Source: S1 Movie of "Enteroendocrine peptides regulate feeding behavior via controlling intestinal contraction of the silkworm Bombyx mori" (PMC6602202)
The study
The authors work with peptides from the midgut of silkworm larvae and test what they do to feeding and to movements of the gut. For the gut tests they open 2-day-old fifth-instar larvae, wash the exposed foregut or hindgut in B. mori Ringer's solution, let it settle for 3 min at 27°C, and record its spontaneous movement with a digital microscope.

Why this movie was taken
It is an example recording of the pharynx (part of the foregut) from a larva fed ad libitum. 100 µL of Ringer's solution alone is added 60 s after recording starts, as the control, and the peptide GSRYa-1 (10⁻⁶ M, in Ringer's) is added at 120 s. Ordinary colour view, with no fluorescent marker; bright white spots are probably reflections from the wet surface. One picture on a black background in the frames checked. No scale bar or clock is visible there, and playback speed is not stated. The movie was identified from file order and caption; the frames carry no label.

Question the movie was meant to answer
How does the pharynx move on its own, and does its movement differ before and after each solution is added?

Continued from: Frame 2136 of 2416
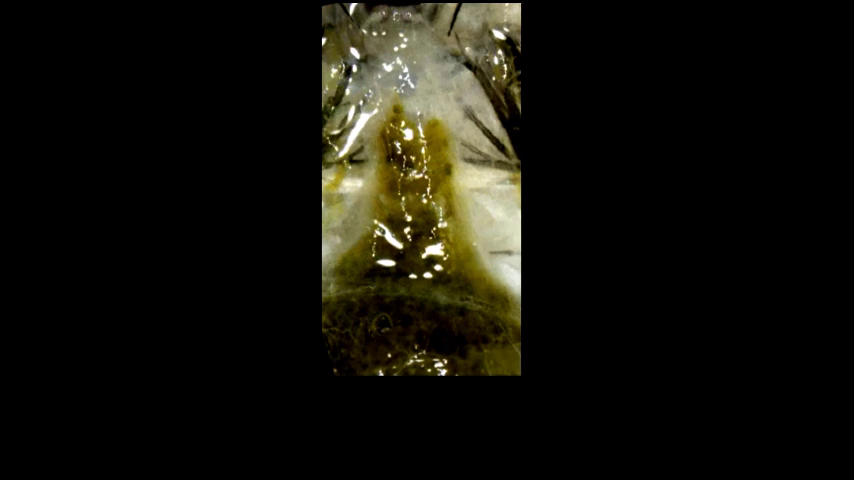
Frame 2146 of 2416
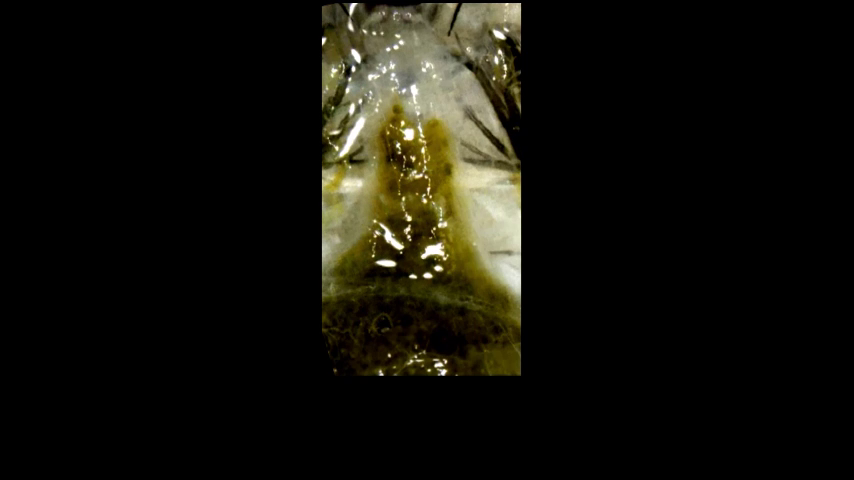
The pharynx ends its pause and opens again, so the motor rhythm has resumed after the second flood. Within about five frames the midline folds spread to both sides of the darker central patch and the ridge along the furrow lights up. The wall then widens only slightly more and holds. Highlights over the flare stay almost fixed, so muscle is a better explanation than draining fluid, and this return to the open form confirms that the pause was in the folded phase.

That phase lasted nearly 30 frames, or about 0.9 s, longer than the 14 to 19 just before the fluid but shorter than the one that followed Ringer's. Some 2.5 s after GSRYa-1 probably arrived, the pharynx still makes an opening close to full width, so neither its drive nor its muscle is yet clearly weakened.

Most of this opening is abrupt, so the slow-opening, fast-folding contrast I used to argue for compressor contraction is not consistent. The food tips and side walls stay put.

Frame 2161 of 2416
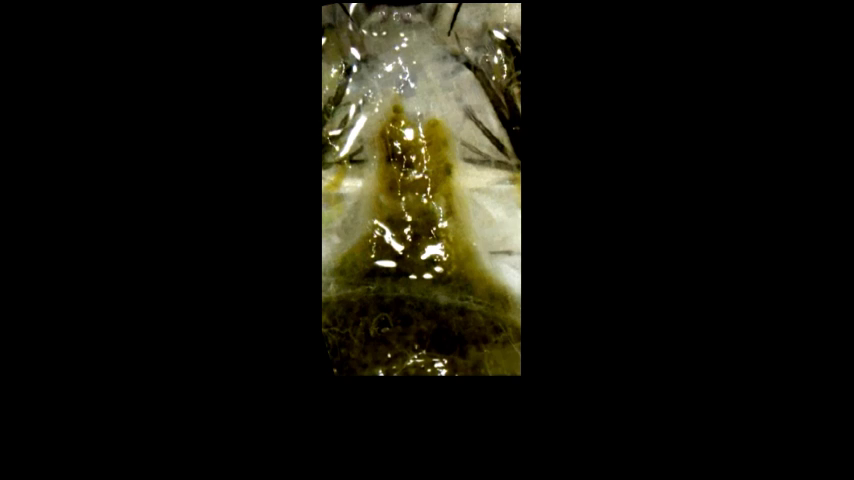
The pharynx folds again and so completes one full cycle after the second flood. Within about five frames the wall draws toward the midline, the dark central patch narrows beneath a peaked line of folds, and the front of the furrow ridge disappears. The wall then holds for at least 10 frames with only slight adjustment. The film over the flare barely changes, so this is muscle movement rather than drainage.

Counting from the previous fold, this cycle took about 40 frames, or 1.3 s, slightly longer than the 30 to 35 just before the fluid. Its open phase, about 12 frames, is short, so the extra time lies in the folded pause. This is still quicker than the first cycles after Ringer's, so about 3 s after GSRYa-1 probably arrived no slowing beyond the control response can be seen. One cycle does not show that the rhythm will last. The food tips stay put, so still no visible transport follows.

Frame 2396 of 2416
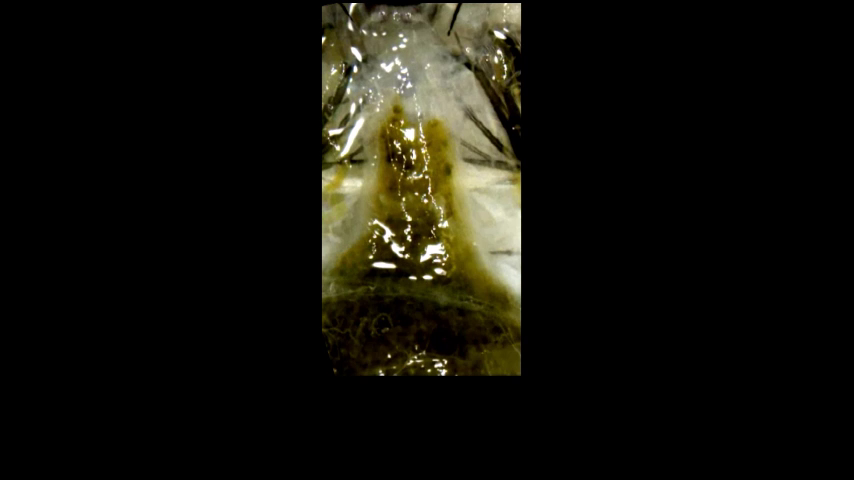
The pharynx has stopped its full strokes, the clearest change in motor behaviour so far. It began to spread out of its last fold about 3.5 s after the second flood, stalled after a small part of the movement, and has stayed there for some 225 frames, about 7.5 s. At its earlier pace six or seven full cycles would have fitted in. The wall rests nearer the folded form than the open one: the line of folds remains near the midline, the front of the furrow ridge does not light up and the dark patch does not widen.

The rhythm is not entirely gone. The folds still shift very slightly about every 40 frames, or 1.3 s, with roughly a seventh of the former change in surface pattern, while the body wall shows no such beat. The pacemaker, probably in the frontal ganglion, may therefore still run while fewer motor neurons fire or the muscle answers weakly.

At the same delay after Ringer's the pharynx was cycling with full swing, so this goes beyond the control response and fits inhibition by GSRYa-1. Fatigue or a second soaking remains possible in one preparation. Stopping near the folded form suggests that opening is the active stroke, perhaps by dilator muscles, although steady circular contraction would look alike. The food tips stay put.

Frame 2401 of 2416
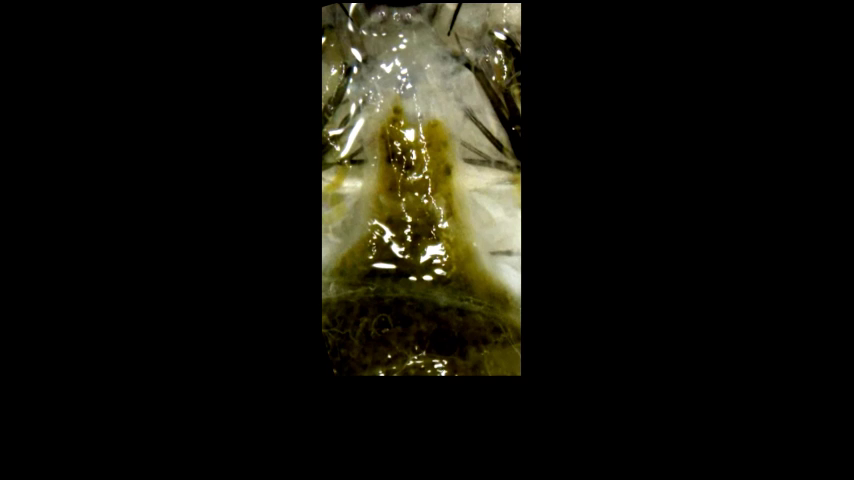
The pharynx stays in its stalled form, nearer folded than open, with no new stroke. The folds remain close to the midline, the front of the furrow ridge stays unlit, and neither the food tips nor the walls of the food-filled part move. The film over the flare is now almost fixed too, so draining fluid is not masking a contraction.

These few frames bring the stretch without a full stroke to about 230, close to 8 s, and they end some 11 s after GSRYa-1 probably went in. That is far longer than any pause during the baseline or the Ringer's control, so it is more than one missed beat, though the recording is too short to show whether the arrest lasts or washes out. Inhibition by the peptide is the most likely reading, with tiring tissue as the main alternative. The still wall cannot show whether its muscle is relaxed or holding steady tension.

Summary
The pharynx alternates between an open form and a folded form drawn toward the midline. Its muscles probably follow bursts from the frontal ganglion, as in other caterpillars, with no travelling wave or food transport visible behind it. Fluid arrives at about frames 241 and 2066. These floods lie about 1,825 frames apart; as the additions were planned 60 s apart, the movie runs at about 30 frames per second and starts about 8 s before Ringer's. A companion ileum recording shows nearly the same spacing.

On this clock the pharynx folds about every 45 frames (1.5 s) before any fluid. After Ringer's it first slows to about 50 frames, then quickens to about 41 (frames 490–819), 36 (854–1624) and 30–35 just before the second flood, always with full swing. After the second flood it makes one more full cycle of about 40 frames (2110–2149). It then begins to open near frame 2171, stalls nearer the folded form and makes no further full stroke up to the end at about 2401, some 230 frames or close to 8 s. Only a faint beat of about 40 frames remains, roughly a seventh of the former swing.

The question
On its own, the pharynx opens and folds rhythmically, about 0.7 times per second, holding each shape for a fraction of a second to one second. Ringer's slows it briefly and does not weaken it; the rhythm then runs faster than baseline, near 0.8 to 1 per second, until the second addition. After the second flood, almost certainly GSRYa-1, full strokes end within about 3.5 s and do not return in the remaining 8 s. At the same delay after Ringer's the pharynx was cycling fully. The difference is therefore clear in this recording and fits inhibition by GSRYa-1. It is one preparation, without washout or a second Ringer's addition at the same late time, and the additions are identified by timing alone, so fatigue or repeated soaking is not excluded.

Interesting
1. The rhythm seems to outlast the strokes. After the arrest the folds still shift faintly about every 40 frames, close to the former pace, and the body wall does not. The peptide may weaken motor output or muscle more than it slows the pacemaker. Confidence is moderate, because the remaining movement is small and read from surface glints. Recording the frontal ganglion's nerves during the addition would tell nerve from muscle.

2. The pharynx stops nearer its folded form, which suggests opening is the active stroke, perhaps by dilator muscles; in locusts, frontal ganglion nerves reach the pharyngeal dilators [PMC3429060]. I am only moderately sure, since steady circular contraction would look the same. Recording from dilator and compressor muscles, or cutting the nerves, would show which contracts.

3. The pharynx cycles while the food tips stay put throughout. It may be pumping without content, with passage behind it closed or the rest of the foregut uncoupled. Reflections on one flank of the flare do shift faintly in step with the pharynx, and lose that step after the arrest, so some pull is passed back; a small flickering patch on the other flank does not keep step and is probably fluid. Dye in the lumen and particles stuck to the wall would test transport and coupling.

